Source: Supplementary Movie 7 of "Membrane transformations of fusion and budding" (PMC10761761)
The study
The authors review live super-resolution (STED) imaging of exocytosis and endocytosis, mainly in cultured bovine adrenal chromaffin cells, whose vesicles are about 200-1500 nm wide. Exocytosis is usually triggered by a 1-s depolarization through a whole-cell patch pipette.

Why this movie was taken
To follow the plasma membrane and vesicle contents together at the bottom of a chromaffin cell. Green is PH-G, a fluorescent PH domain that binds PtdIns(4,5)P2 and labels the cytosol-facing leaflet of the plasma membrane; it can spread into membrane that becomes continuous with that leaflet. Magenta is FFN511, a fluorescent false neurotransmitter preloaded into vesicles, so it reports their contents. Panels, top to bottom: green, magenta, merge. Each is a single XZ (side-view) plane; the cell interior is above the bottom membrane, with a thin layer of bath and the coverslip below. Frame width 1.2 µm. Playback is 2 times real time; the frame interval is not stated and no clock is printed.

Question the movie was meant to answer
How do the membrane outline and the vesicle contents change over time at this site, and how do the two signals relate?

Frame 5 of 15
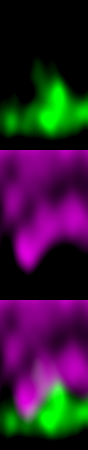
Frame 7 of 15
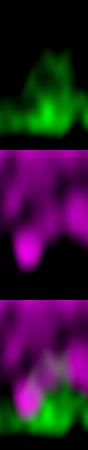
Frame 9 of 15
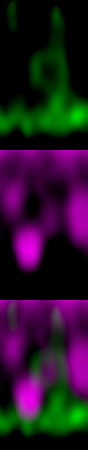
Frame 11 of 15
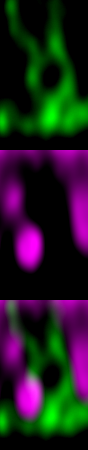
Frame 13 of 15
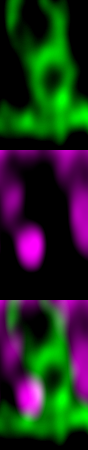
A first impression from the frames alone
Possible passage of the deeper vesicle's contents through the first fused vesicle. Frames: FFN511 in the ring falls sharply by frame 8. A discrete column of FFN511 is then seen inside the lumen at frame 9, the frame in which the deeper area loses about half its dye, and both are empty by frame 10. Note 4 called the small rise residue or blur. Inference: a brief rise in an emptied vesicle just as its partner starts to empty is what cargo flowing through it would produce. It would also suggest that the exit pore to the bath was, for a moment, more restrictive than the link between vesicles. This would be more direct evidence for compound fusion than the stacked outlines. Only one frame shows it and the rise is small.

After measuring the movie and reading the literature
One-frame dye flicker in an emptied vesicle
In one event, dye in an already opened vesicle rises slightly for a single frame as the vesicle behind it starts to empty; similar rises occur elsewhere in the movie, so cargo flowing through it is possible but not shown.

What could not be tested comes first: there is one event, one frame, no raw FFN511, no neighbouring plane, no pore marker, and no other listed movie with FFN511. The cause of the rise is therefore open.

Seen in this event: the lower vesicle, outlined by PH-G, loses most of its dye between frames 6 and 8 (column 151, 125, 57). The area above it falls from 131 to 70 at frame 9 and to 19 at frame 10. Stacked green outlines are clear from frame 10. This is the sequential release the authors describe.

At frame 9 a discrete magenta column stands in the lower lumen: 77, against 57 before and 0 after. Its contrast with the flanks rises from 6.8 to 32. Neighbour blur is unlikely, since the upper dye falls, the right vesicle is steady and the gaps hardly brighten. Green bleed-through and rigid drift do not explain it.

Whether it exceeds ordinary variation depends on the yardstick. Of windows in frames 1-6, 0.2-0.4% rise as much; in frames 10-15, about 5% do. Equal patches occur in 7 of 10 quiet transitions by plain brightness and 9 of 10 by contrast. In the same transition an equal or larger patch lies at the right vesicle's lower edge. On the other side, within x14-74 the column is the largest rise of that transition, and it has the largest fall-rise-fall of the movie, 25.6 against 23.1 at the next site. That last test is biased towards emptying vesicles, and the site was picked after looking.

Other evidence leans towards residue: the ridge is already present at frame 7, frame 8 may simply be low, with the ring open-topped there and closed at frame 9, and a trough separates column from upper area at frame 9. The gain is about 7% of the dye lost above, which fits either reading.

I put varying residual dye at 60% and true transit at about 27%. The further inference about relative pore sizes is untested: zero is a display clip and there is no clock. Deconvolution is stated in related papers and only inferred here.

The source draws cargo leaving through the first vesicle (Figs 4c and 6) but does not show this rise in what I read. The original study could not be opened. What would be new is only a direct glimpse of a route already proposed.

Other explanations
1. Deep cargo passing through the first vesicle (about 27%). For: place and timing; contrast rises while flanks are flat or falling; rarity against early noise and the rebound statistic. Against: one frame of one event; ordinary against late noise (about 5%); a pre-existing ridge; a trough rather than a stream at frame 9. Untested: any link or pore between the lumens.
2. First vesicle transiently resealed, or other dye-filled membrane entering the plane (about 8%). For: the ring looks closed at frame 9. Against: no pore marker, so nothing supports it directly.
3. Blur from the deep area or flanking vesicles (about 4%). Against: deep dye falls, the right vesicle is steady (173 -> 171), the gaps do not brighten much (right gap 47 -> 50, left gap 33 -> 1). No blur model was fitted, as the raw data and point-spread function are not available.
4. Green bleed-through (about 1%). Against: green in the same ROI is 165 and 159 at frames 14-15 while magenta is 0.
Rigid drift: magenta landmarks move at most 0.25 px from 8 to 9. Out-of-plane motion cannot be tested.

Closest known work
Nearest opened: PMC10761761 (source, passages and Figs 2, 4, 6). Same: two-vesicle sequential FFN511 release, with cargo drawn as leaving through the first vesicle. Left as new, if real: seeing a one-frame rise of dye in the first lumen.
PMC9444071 (opened, passages): the group's review; its Fig. 2E legend describes first then second FFN release; no lumen rise described in the passages read.
PMC11795275 (opened, passages): tPA-GFP detects sequential/compound exocytosis in beta cells by TIRF; different probe and geometry; no transit described in the passages read.
PMC5681557 (abstract opening only): granule-granule fusion forming a release channel in mast cells; same concept, no imaged rebound there.
PMC9205584 (Ge et al. 2022, origin of the movie): not in the open collection. It may contain the trace, so absence from print is not established.
PMC11166961, PMC12526769 (opened): methods only.

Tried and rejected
Rejected as causes: green bleed-through, rigid drift between frames 8 and 9, saturation (about 0% of magenta pixels to frame 9). Made unlikely: neighbour blur.
Went against my fluctuation reading: early noise 0.2-0.4%, largest rise of 8->9 within x14-74, largest fall-rise-fall in the movie; a mix of frames 8 and 10 leaves +33 at y72, x49.
Inconclusive: a mix of frames 7 and 10 leaves residual sd 9.7. Movie 6 first-lumen A532 in a fixed ROI goes from a peak of 186 to 121 near the second fusion, but the outline moves.
Withdrawn from my first draft: the label 'artefact', which no test established, and the pooled 1.8% as a single noise figure.

